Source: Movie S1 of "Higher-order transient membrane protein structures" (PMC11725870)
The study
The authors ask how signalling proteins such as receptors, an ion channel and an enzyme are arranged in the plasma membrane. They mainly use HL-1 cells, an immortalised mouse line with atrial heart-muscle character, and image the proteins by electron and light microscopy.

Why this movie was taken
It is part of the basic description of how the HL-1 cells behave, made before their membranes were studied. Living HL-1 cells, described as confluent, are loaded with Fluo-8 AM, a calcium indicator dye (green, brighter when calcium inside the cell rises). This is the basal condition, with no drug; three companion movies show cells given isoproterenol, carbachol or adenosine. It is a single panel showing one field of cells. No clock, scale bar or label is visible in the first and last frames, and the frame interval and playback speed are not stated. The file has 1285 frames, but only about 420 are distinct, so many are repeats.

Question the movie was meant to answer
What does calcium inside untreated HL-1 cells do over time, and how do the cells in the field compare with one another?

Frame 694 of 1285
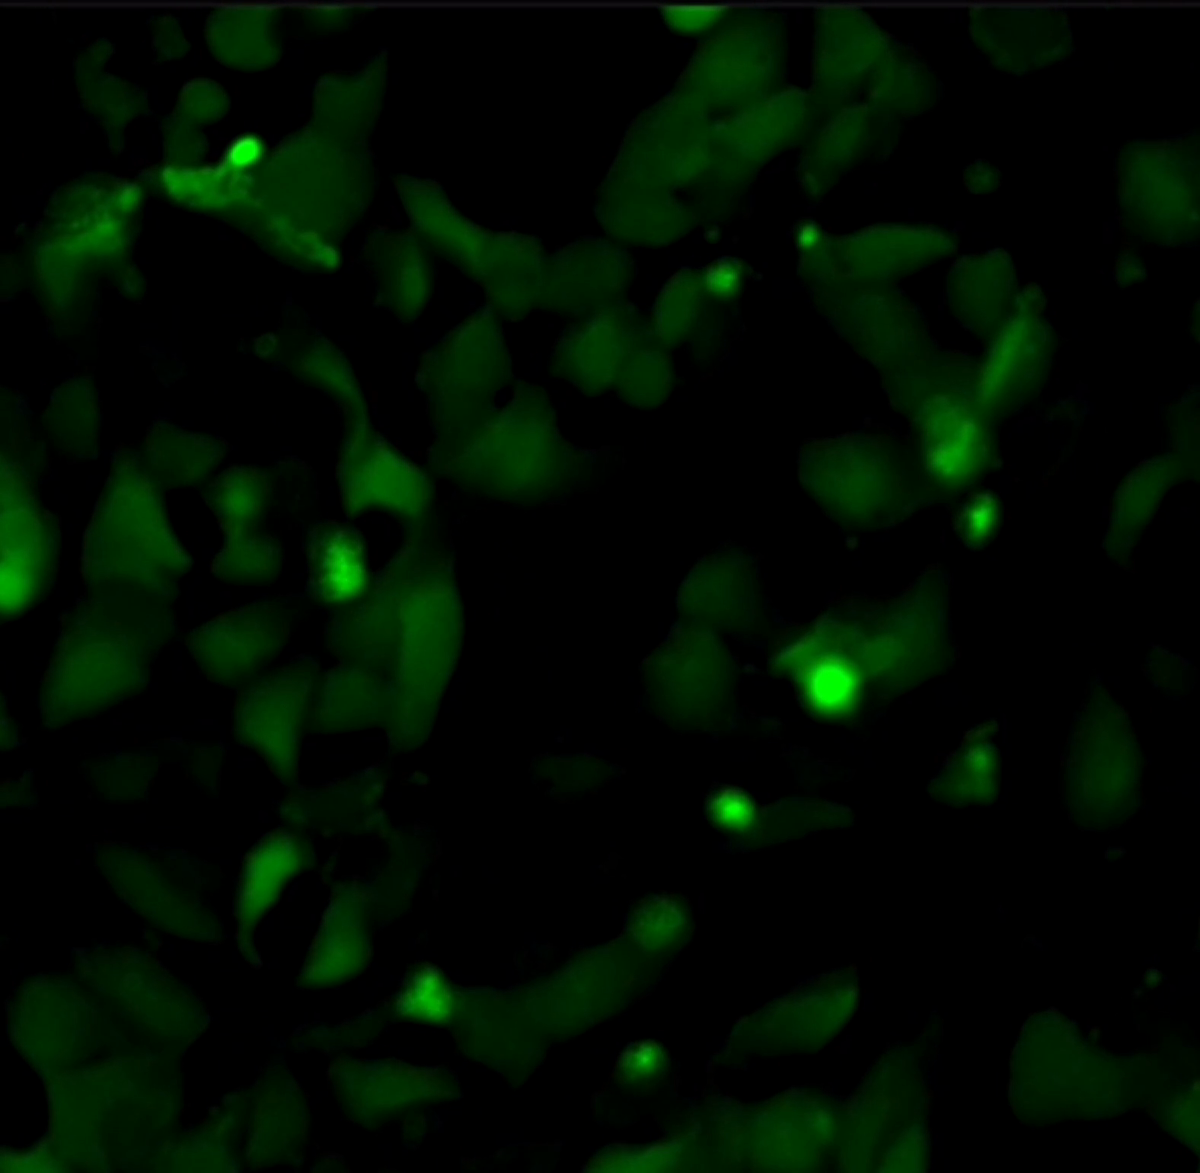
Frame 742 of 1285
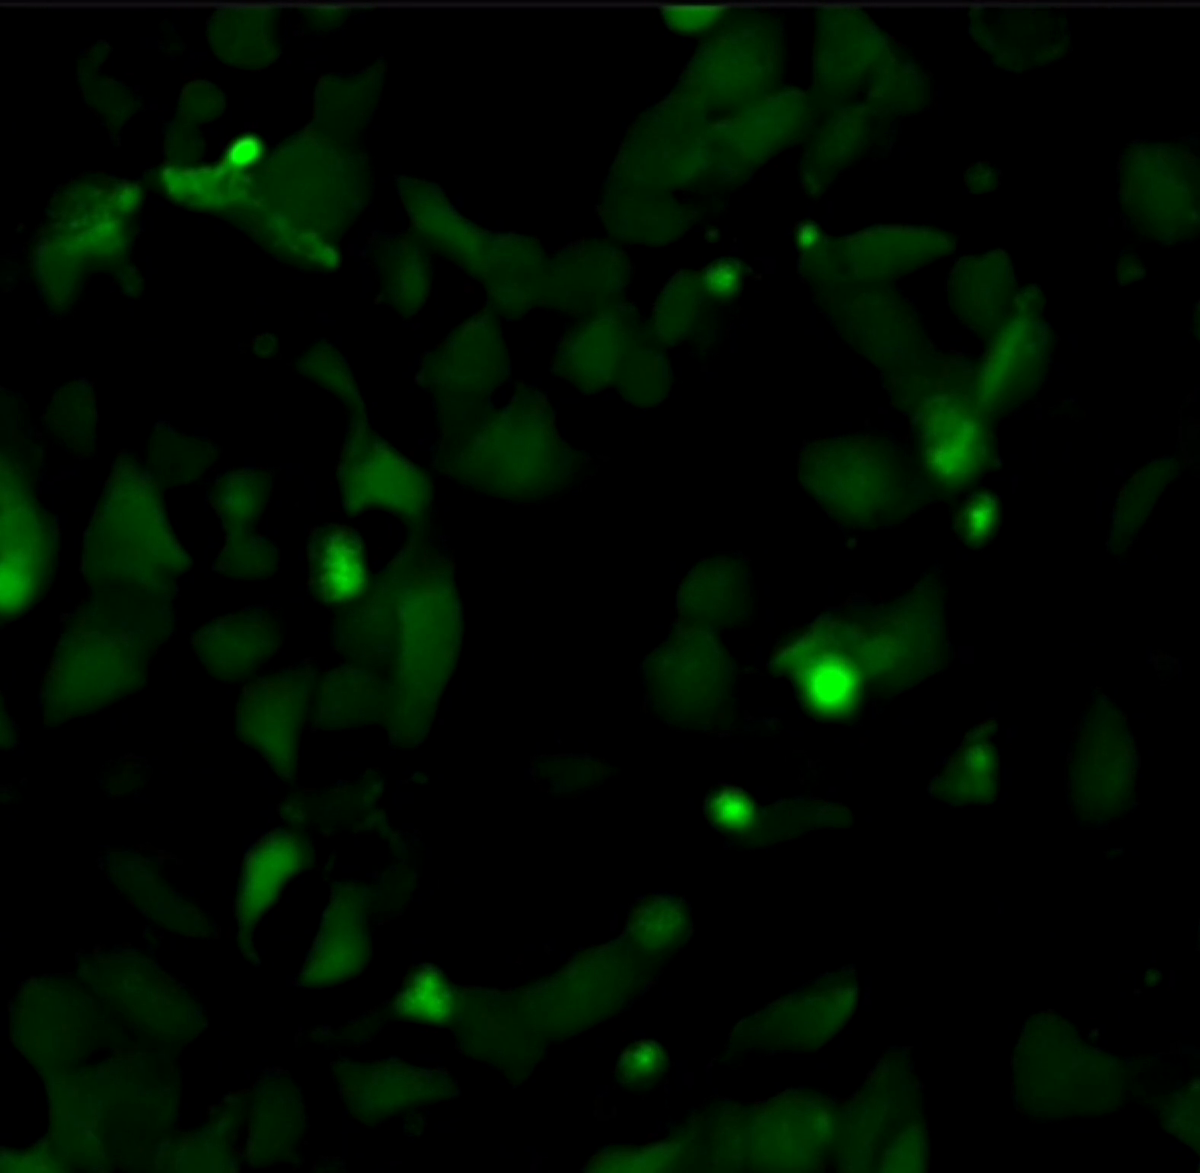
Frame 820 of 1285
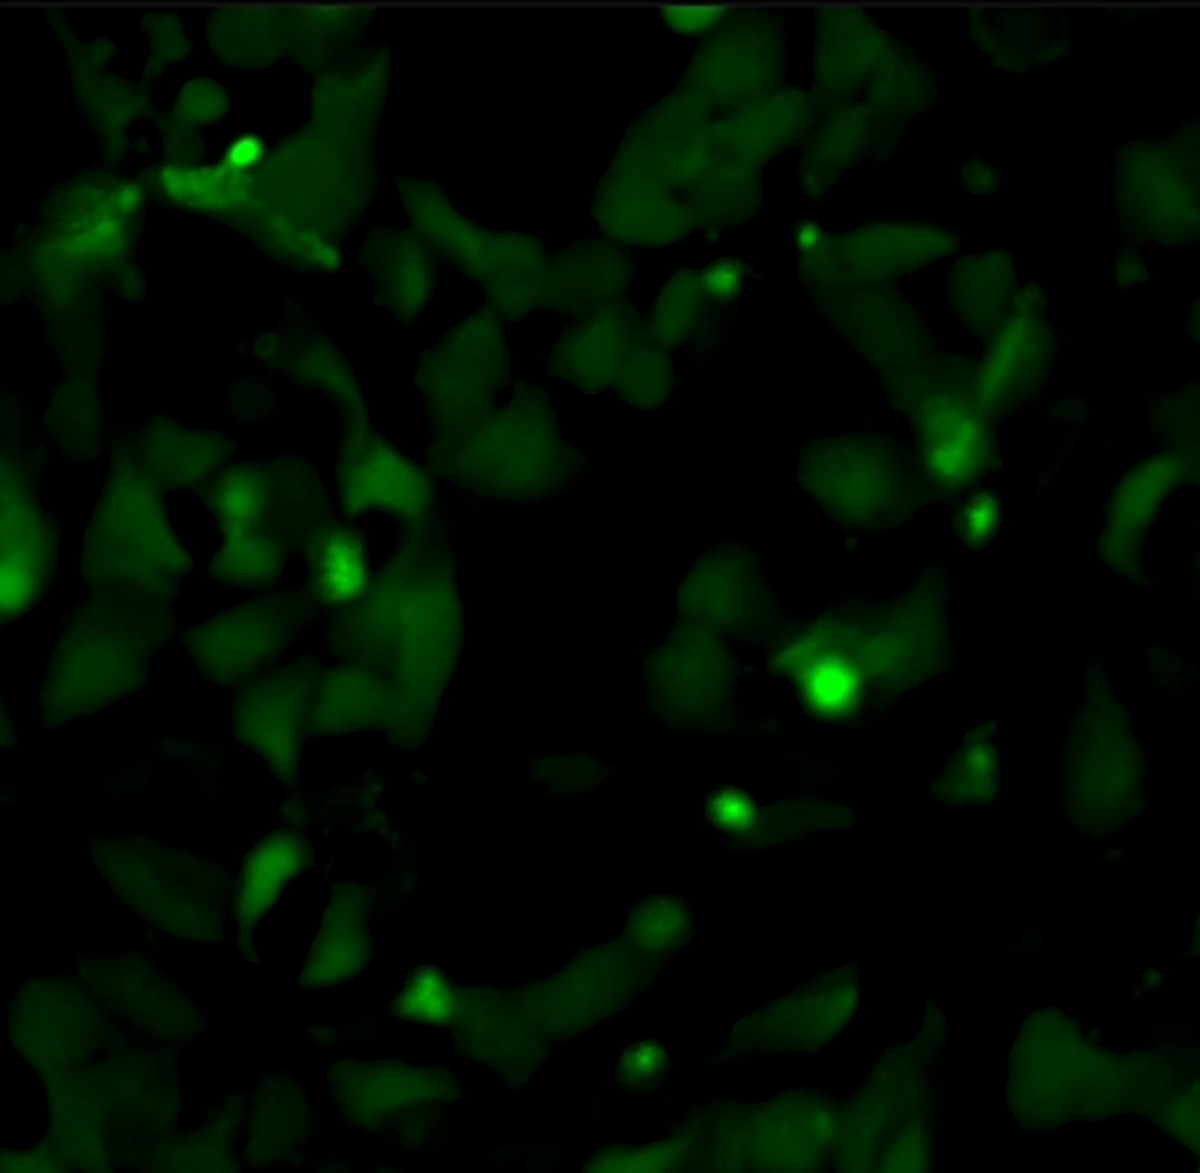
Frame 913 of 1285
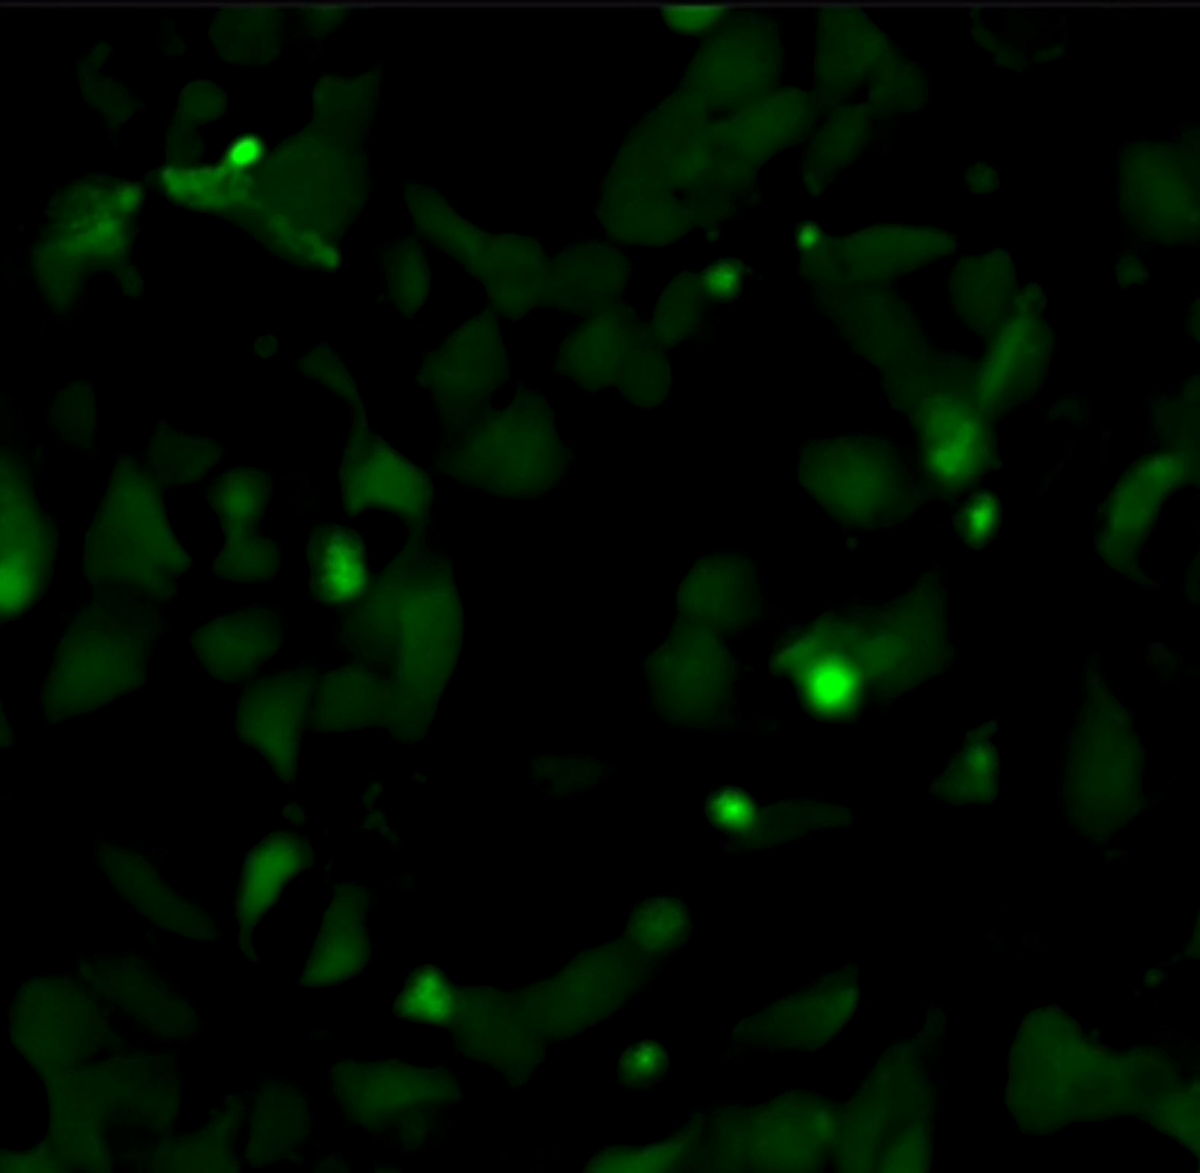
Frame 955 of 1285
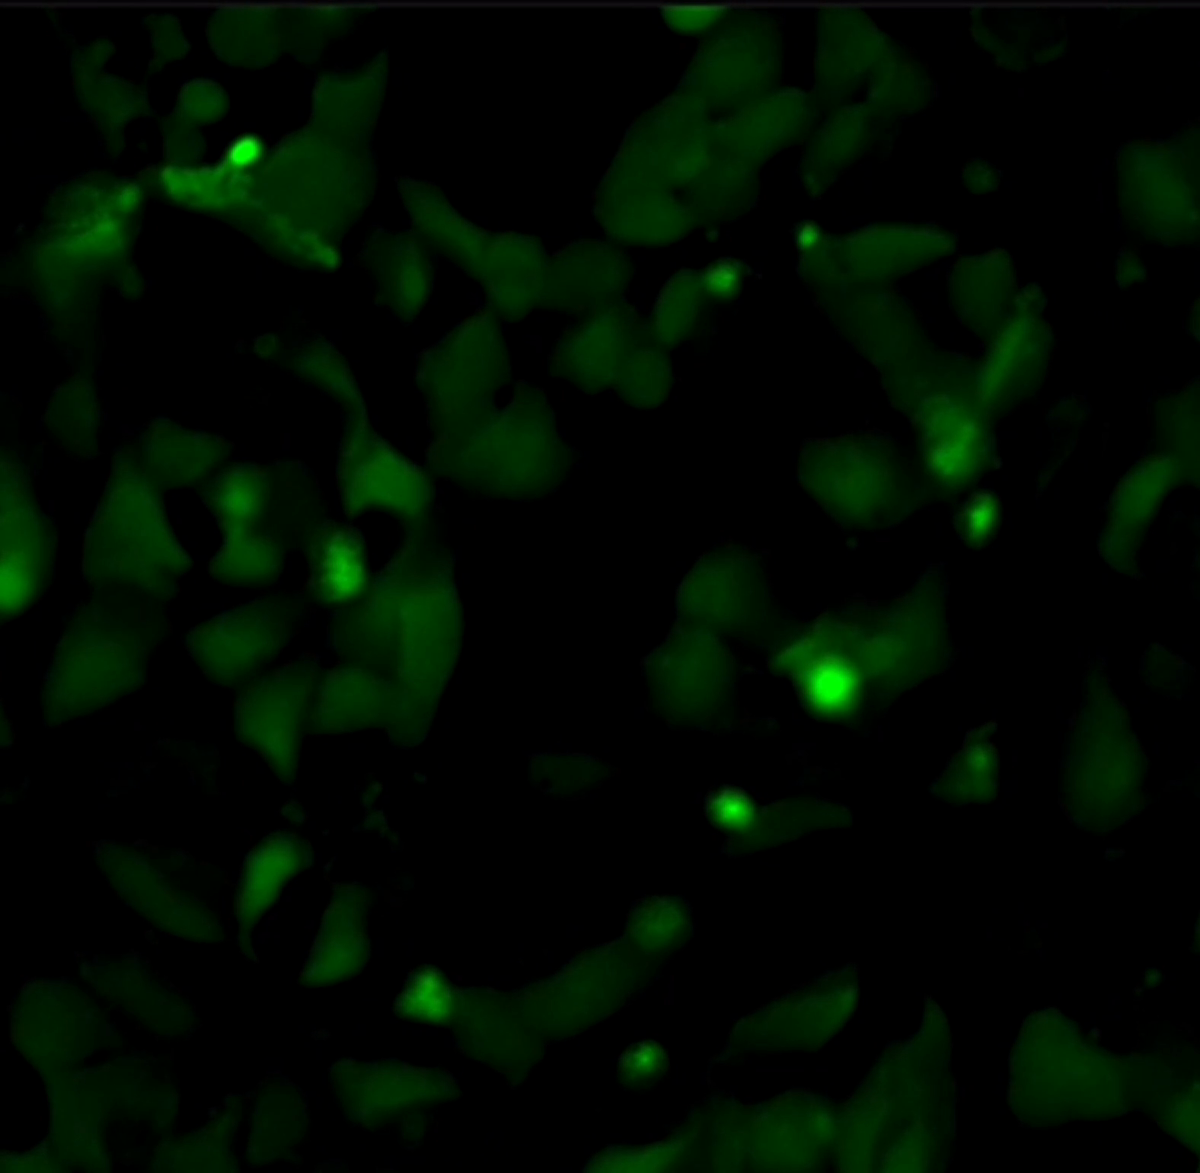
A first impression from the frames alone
One long pause is followed by a lasting change in which site fires first. In cycles two to six the right edge led and the bottom-left cells followed. After the sixth rise the right edge paused for about 174 frames instead of about 123. During the pause the bottom-left cells fired alone (about frame 766, roughly 144 frames after their last rise). The normal right-edge interval then returned, but the old order did not: the bottom left stayed first for the next five cycles. A single missed or late beat should reset to the old order, so this looks like a switch of dominant pacemaker or entry route that then persisted. Known cardiac physiology includes escape beats and shifts of the leading pacemaker; that this is one is inference, since voltage was not recorded and the source may lie outside the field.

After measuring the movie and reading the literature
Beating heart-cell sheet changes its leading side after pause
In one sheet of mouse heart-derived cells, a long gap between beats was followed by a corner patch flashing just ahead of the main calcium wave for four beats, but the patch fired only locally and had probably been ahead before the movie began, so it looks like beat sources trading the lead rather than a lasting new pacemaker.

What cannot be tested comes first. There is one pause in one field, no voltage record and no view beyond the frame, so neither the source nor the pause as cause is established. Two results also count against a lasting pause-induced switch: the bottom left was probably ahead before any pause, and the isoproterenol movie changes order without one.

Untreated HL-1 cells flash with calcium in waves. In cycles 2-6 the wave enters from the right and all 16 of 16 units in the bottom-left quadrant follow, 3-8 frames after the right edge at the site timed. The right edge then pauses for 176 frames instead of about 125. During that gap the bottom left fires at frame 766: 11 of its 16 units, against 4 of 64 elsewhere. In cycles 7-10 it is ahead by 22-27 frames. Quiet windows give 0-1 of 80 units, and calcium decay is unchanged across the pause, so this core observation is real.

The reading needs narrowing. First, bottom left leads four of the five later cycles; in the fifth, 11 of 12 top-left units fire first and that wave sweeps down. Second, bottom left never drives the field: its early event falls to 5 units, with none elsewhere after the first time, while the right-led wave still fires 63, 59, 57 and 40 of the other 64. Third, at frame 1 eight of 11 core bottom-left units are already high, and only 3 of 11 answer the first right wave. They had probably just fired ahead of it; the rise itself lies before the movie. Fourth, the bottom left was late too (146 frames), so the long right-edge gap is a general delay plus the change of order.

The best reading is competing sites in a patchily coupled sheet that is losing responsiveness. A slow link or a shared off-field source could explain the lag, and order wandering unrelated to pauses is not excluded.

In S2 a ~136-frame gap is followed by three beats with 11 of 11 bottom-left units ahead, but bottom left had also led 11 of 11 in an earlier beat, so it is only a partial repeat. S3 and S4 cannot test it.

In the parts searched, the source paper reports only rate; Fig. 1B shows no pause. Shifts of leading site with longer intervals are known in cultured heart cells (PMC9541716), as are turns between sites (PMC4452796) and moves between corners (PMC8920264). What remains is a small HL-1 example with a locally early, non-driving patch.

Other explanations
1. Slow link from bottom left to right edge, or one off-field source with two routes (~30%; overlaps with the above). For: lag stays within 22-28 frames over five cycles, both intervals shorten together, a few lower-right cells brighten at 769-772. Against: right units firing with the early event are 1, 0, 0, 0 of 15, no joining front is seen, and five near-equal intervals could hold a lag by chance.
2. Simple escape beat reset by the next wave (~10%). For: timing at 766. Against: BL2's later early events come 78-93 frames after its rise on the right wave, shorter than 146. But BL1 hardly answers the right wave (+0.2 to +1.5), so some cells may not be reset; this is not a clean test.
3. Reentry through tissue outside the field (~10%): not testable.
4. Splice, repeated frames, drift or bleaching producing the order change (<3%): the decay constant is unchanged. Bleaching or photodamage may still contribute to the falling response; this was not separated from rundown.
5. Order wandering with no relation to pauses (~35%; also overlaps): favoured by cycle 1 and S2; one pause per movie cannot exclude it.

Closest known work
Nearest: PMC9541716 (opened). Mouse ventricular cultures on electrode arrays: site of origin switches frequently, longer intervals go with larger changes of activation pattern, explained as the primary site slowing and another taking over. Left as new here: HL-1 cells, calcium imaging at cell scale, and a patch that fires early but does not drive the field.
PMC8920264 (opened): lead moves between opposite corners in stem-cell cardiomyocytes, sometimes with both leading for one beat, then stays. Same kind; no pause link in the passages read.
PMC4452796 (opened): calcium maps of rat monolayers with several initiation sites taking turns, and pauses. Same kind; primary cells.
PMC9135279 (opened): software detecting such translocations.
PMC7417656 (opened): HL-1 monolayers with spontaneous re-entrant, fibrillatory activity; no pause-linked shift in the passages read.

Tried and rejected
Splice or frozen frames across the pause (not supported). Takeover of the field by bottom left (rejected). Five-cycle lead (rejected: 4 of 5). A bottom-left-first order that began with the pause (speaks against it: cycle 1). S2 as a clean repeat (rejected: order alternates before its pause). A front joining bottom left to right edge (only a trace at 769-772). Independent against coupled clocks, and pause as cause against coincidence: cannot be separated with this length of recording. The literature searches made found no HL-1 paper reporting a pause-linked shift of leading site; this is not proof that none exists.

